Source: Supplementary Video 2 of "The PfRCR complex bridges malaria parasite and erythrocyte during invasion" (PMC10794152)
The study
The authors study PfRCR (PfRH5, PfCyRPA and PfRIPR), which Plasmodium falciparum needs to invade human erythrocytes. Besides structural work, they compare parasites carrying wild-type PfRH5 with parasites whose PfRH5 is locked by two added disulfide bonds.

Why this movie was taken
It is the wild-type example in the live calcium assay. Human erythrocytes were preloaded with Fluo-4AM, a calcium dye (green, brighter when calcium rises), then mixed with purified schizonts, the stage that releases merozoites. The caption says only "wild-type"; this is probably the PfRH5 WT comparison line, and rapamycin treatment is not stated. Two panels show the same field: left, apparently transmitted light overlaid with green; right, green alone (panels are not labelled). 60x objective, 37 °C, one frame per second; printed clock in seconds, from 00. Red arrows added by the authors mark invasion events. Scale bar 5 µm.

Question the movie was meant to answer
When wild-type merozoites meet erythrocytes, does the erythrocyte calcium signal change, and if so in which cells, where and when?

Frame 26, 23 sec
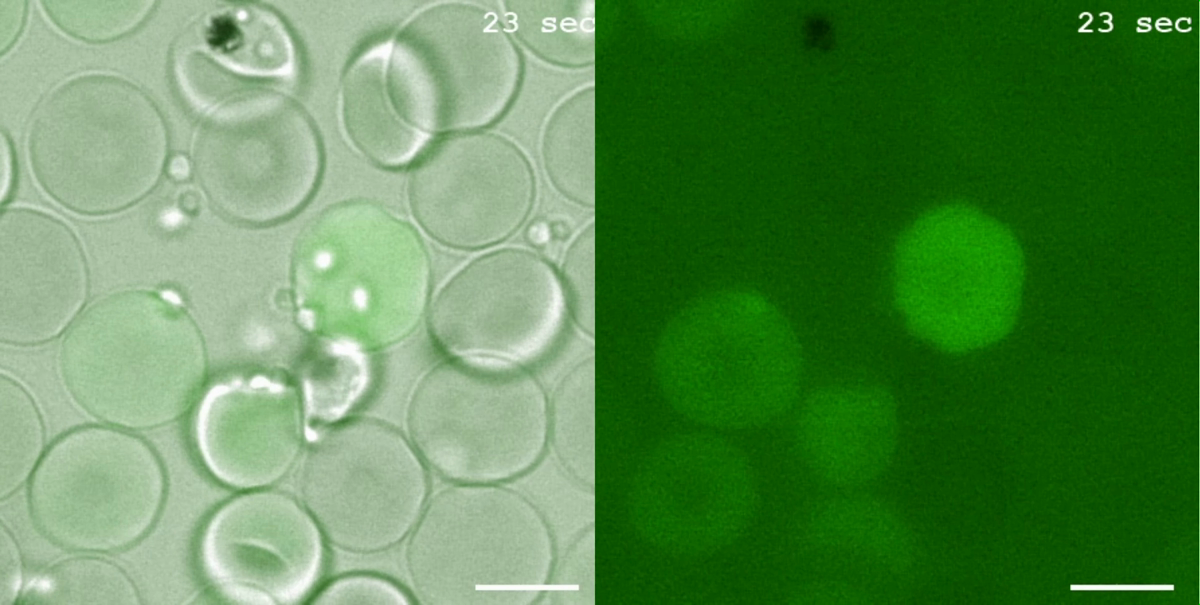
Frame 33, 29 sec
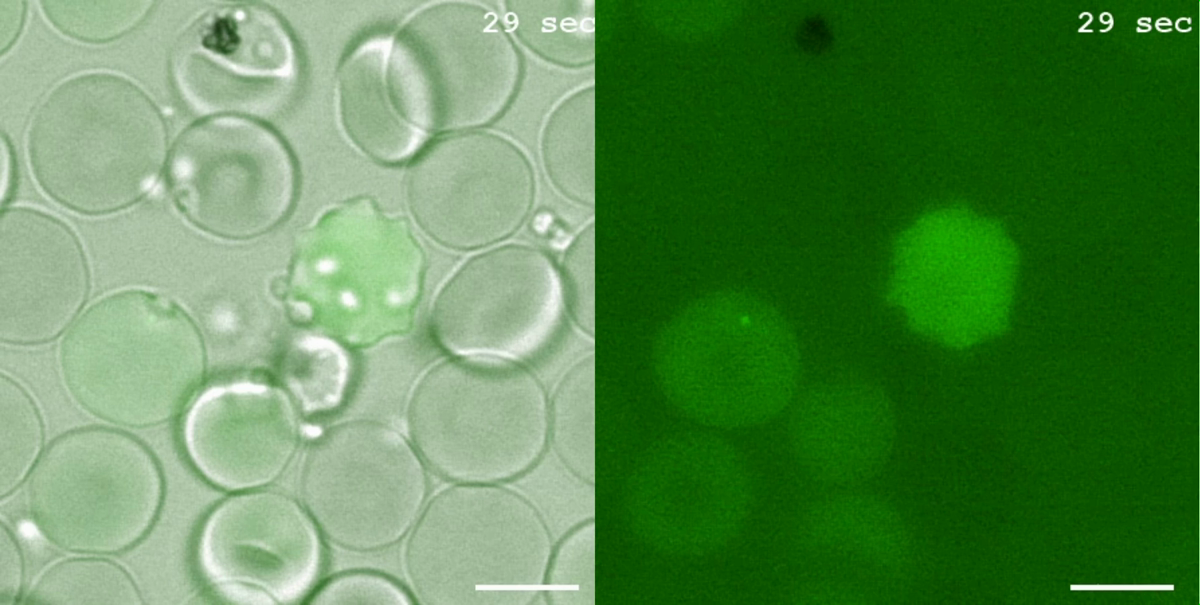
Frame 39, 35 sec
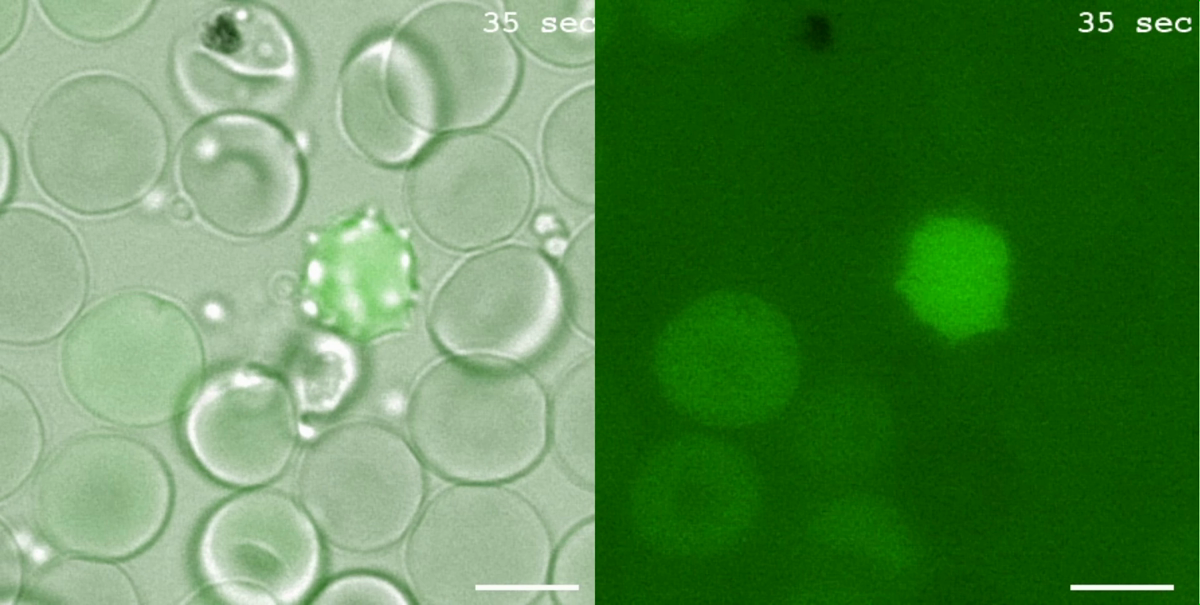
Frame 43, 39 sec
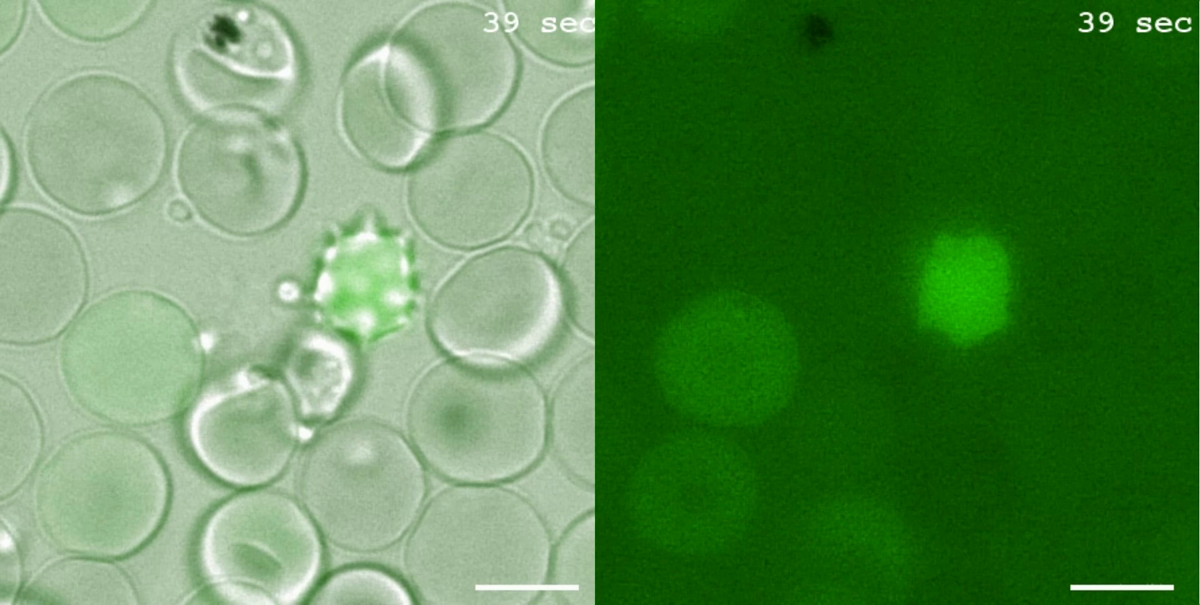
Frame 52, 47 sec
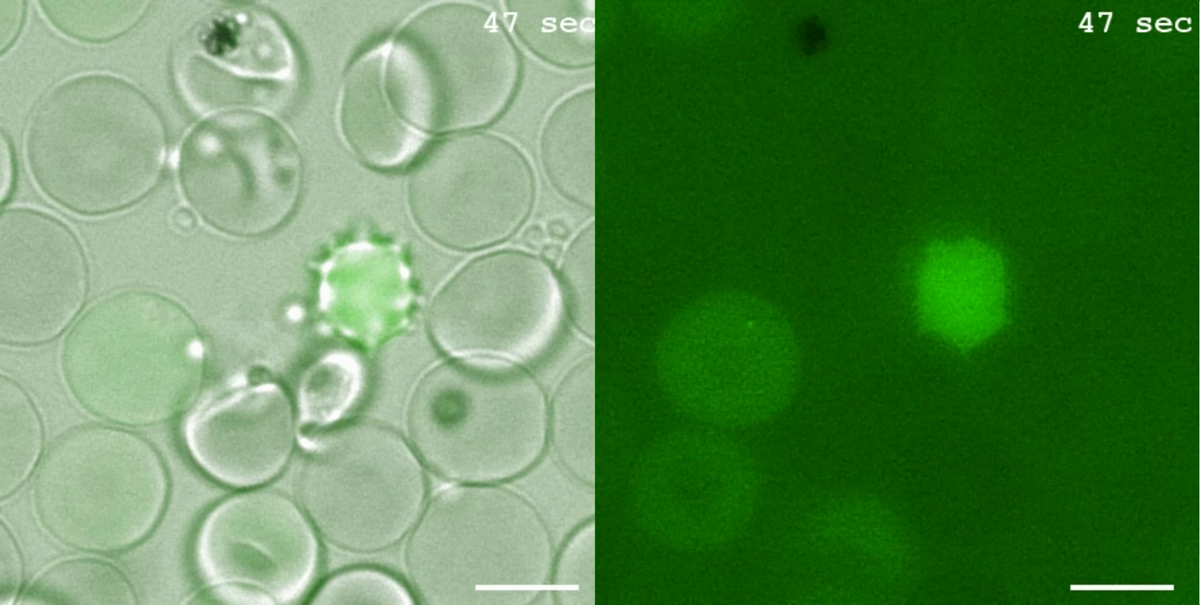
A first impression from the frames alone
A late Fluo-4 focus appears after the cell-wide rise, as the merozoite seems to enter, and recurs until about 54 s. Seen: the cell-wide rise comes at 19-20 s with only a faint focus at the pit. A sharp punctum then appears at about 28-31 s, slightly deeper than the merozoite. It fades by 35 s and recurs weakly at about 42, 47 and 54 s near the same place, where a faint ring about 1.3 µm across is later seen. Inference: a focus that follows the global rise does not look like the initial entry point for calcium. It could be dye delivered into a calcium-rich parasite compartment (rhoptry or nascent vacuole), a calcium store inside the entering merozoite, or a leak at the closing junction. The recurrence could reflect pulses or a small body moving through focus.

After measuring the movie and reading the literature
Entry calcium spot seems to follow parasite inward
In one of five red cells measured as malaria parasites attacked them, the known calcium-dye spot at the contact point moved inward with the parasite and could still be detected, weak and flickering, about a minute later; in three of the others it was lost within seconds, and the last was unclear.

First, what the evidence cannot carry. The movie has no parasite marker, no depth and no calcium-insensitive dye, so the compartment and the cause of the spot are untested. And the striking part, a spot lasting about a minute, was clear in only one of five attacked cells measured.

A merozoite entering a Fluo-4-loaded red cell is known to light a small spot at its apex. The first reader saw one that seemed to follow the cell-wide rise and to recur. The spot is real: 11-16 control standard deviations at 28-32 s, against a maximum of 4.4 elsewhere in the cell, and no false detections in an unattacked neighbour. But it starts in frame 23 (20 s), the same frame as the small cell-wide step, and it exceeds every equal-depth rim position through frames 23-31. It moves roughly 1 µm inward and sharpens as the merozoite goes in. So the bright late phase is better read as the entry focus carried inward than as a second event.

It nearly vanishes at frames 39-41, returns in bursts, and in averages stays above all control windows to about 86 s. It then lies at the inward edge of a faint ring, beside a weak dye-poor patch. That suits an internalised parasite, but the patch is only 1-2.6 standard deviations and the identity of the spot across the gap is assumed.

The locked-PfRH5 movie shows a focus in three of three events, lasting about 9 to 14 frames in the two clear cases and flickering in one. Two lie on a body within the cell outline; the third stays on the rim. Against long persistence, the top and lower cells return to background. The middle cell is ambiguous because of its surroundings. In the main movie, the first cell's spot is gone by frames 19-24, though its bright cytosol may hide a faint one.

I put about 70% on the known apical punctum moving in with the parasite, as dye in an apical or nascent-vacuole compartment. Real pulses cannot be told from movement in depth.

The source paper scores flux as present or absent (Fig. 2h), and in review its authors call it very localised and transient. Extended Data Figs 4 and 6 do not show it. Weiss et al. reported apical puncta of 11.3 s on average and proposed dye entering the rhoptry, which covers most of what is seen. What is left as new is one cell with a minute-long, intermittent focus. A 3D repeat with a rhoptry marker and a calcium-insensitive dye would decide it.

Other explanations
1. Flicker is only the small body turning or moving in depth (about 65% for the flicker; compatible with the best explanation). For: one focal plane; dim spots shift several pixels. Against: aperture flux falls with the peak (rho 0.70 main, 0.97 Video 3), but a 0.5 µm aperture cannot exclude it.

2. True repeated calcium pulses (about 15%). For: drop and return in 2 of 5 cells. Against: irregular, no depth control.

3. The late signal (after about frame 41) is a different object, for example residual vesicle or membrane fold, or lensing by the ring body (about 25%). For: gap at 39-41, few grey levels, seen clearly in 1 of 5 cells. Against: returns to nearly the same place at the ring's inward edge; bright Video 3 foci vanish while the refractile body remains.

4. Leak at the closing junction (about 10%). For: early focus is at the contact. Against: later focus is on the inner side, away from the rim.

5. Filter or edge artefact for frames 23-36: under 3%, excluded by rim-matched controls.

6. Body lying over the cell, not inside it (about 10%): not excluded without depth data.

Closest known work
Nearest: PMC4344246 (Weiss 2015; opened). Same: punctate Fluo-4 at the merozoite apex in 112 of 248 invasions, from on average 3.5 s before entry and lasting on average 11.3 s, sometimes with a cell-wide flux; erythrocyte Fluo-4 entering a calcium-rich rhoptry already proposed. This covers 4 of my 5 cells in kind (two clear Video 3 durations of about 9-14 s, main cell 1 about 6 s, Video 3 middle at least about 8 s). Different: no focus followed for about a minute in the passages read; its figure whiskers and videos were not viewed, so its longest cases are unknown.

PMC8206130 (Geoghegan 2021; opened). Same: 3D flux at the apical end, 89% of 28, read as dye passing into the rhoptry neck. Different: used as a pre-entry time mark; placed on the extracellular side of the membrane; persistence after entry not described in passages read.

PMC9712106 (2022; opened): Fluo-4 Methods only; nothing on persistence in those passages.

Introini 2018 (recalled lead) is not in the open collection: untested.

LEFT AS NEW: one cell in which a focus at the parasite's site stays detectable, intermittently, for about a minute.

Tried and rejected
Rejected: that the focus only follows the cell-wide rise (both in frame 23 at one-second sampling); that it ends at about 54 s; edge effect as source of the early focus; frozen or spliced frames; whole-field defocus as cause of the flicker.

Corrected from my first draft: 'all three locked-line merozoites entered' is narrowed to two on a body within the cell outline and one on the rim; persistence was then tested in the other cells and mostly failed.

Failed or unclear tests: a first test of main cell 1 used a misplaced window and was redone at the focus. Video 3 middle cell stays slightly above matched controls through frame 102 (for example 7.44 vs 4.52 at 61-80, and below controls before onset, 2.88 vs 5.04), but the window borders another cell and bright bodies, so I count it as ambiguous. Brightness was not compared between lines: exposure and scaling differ.

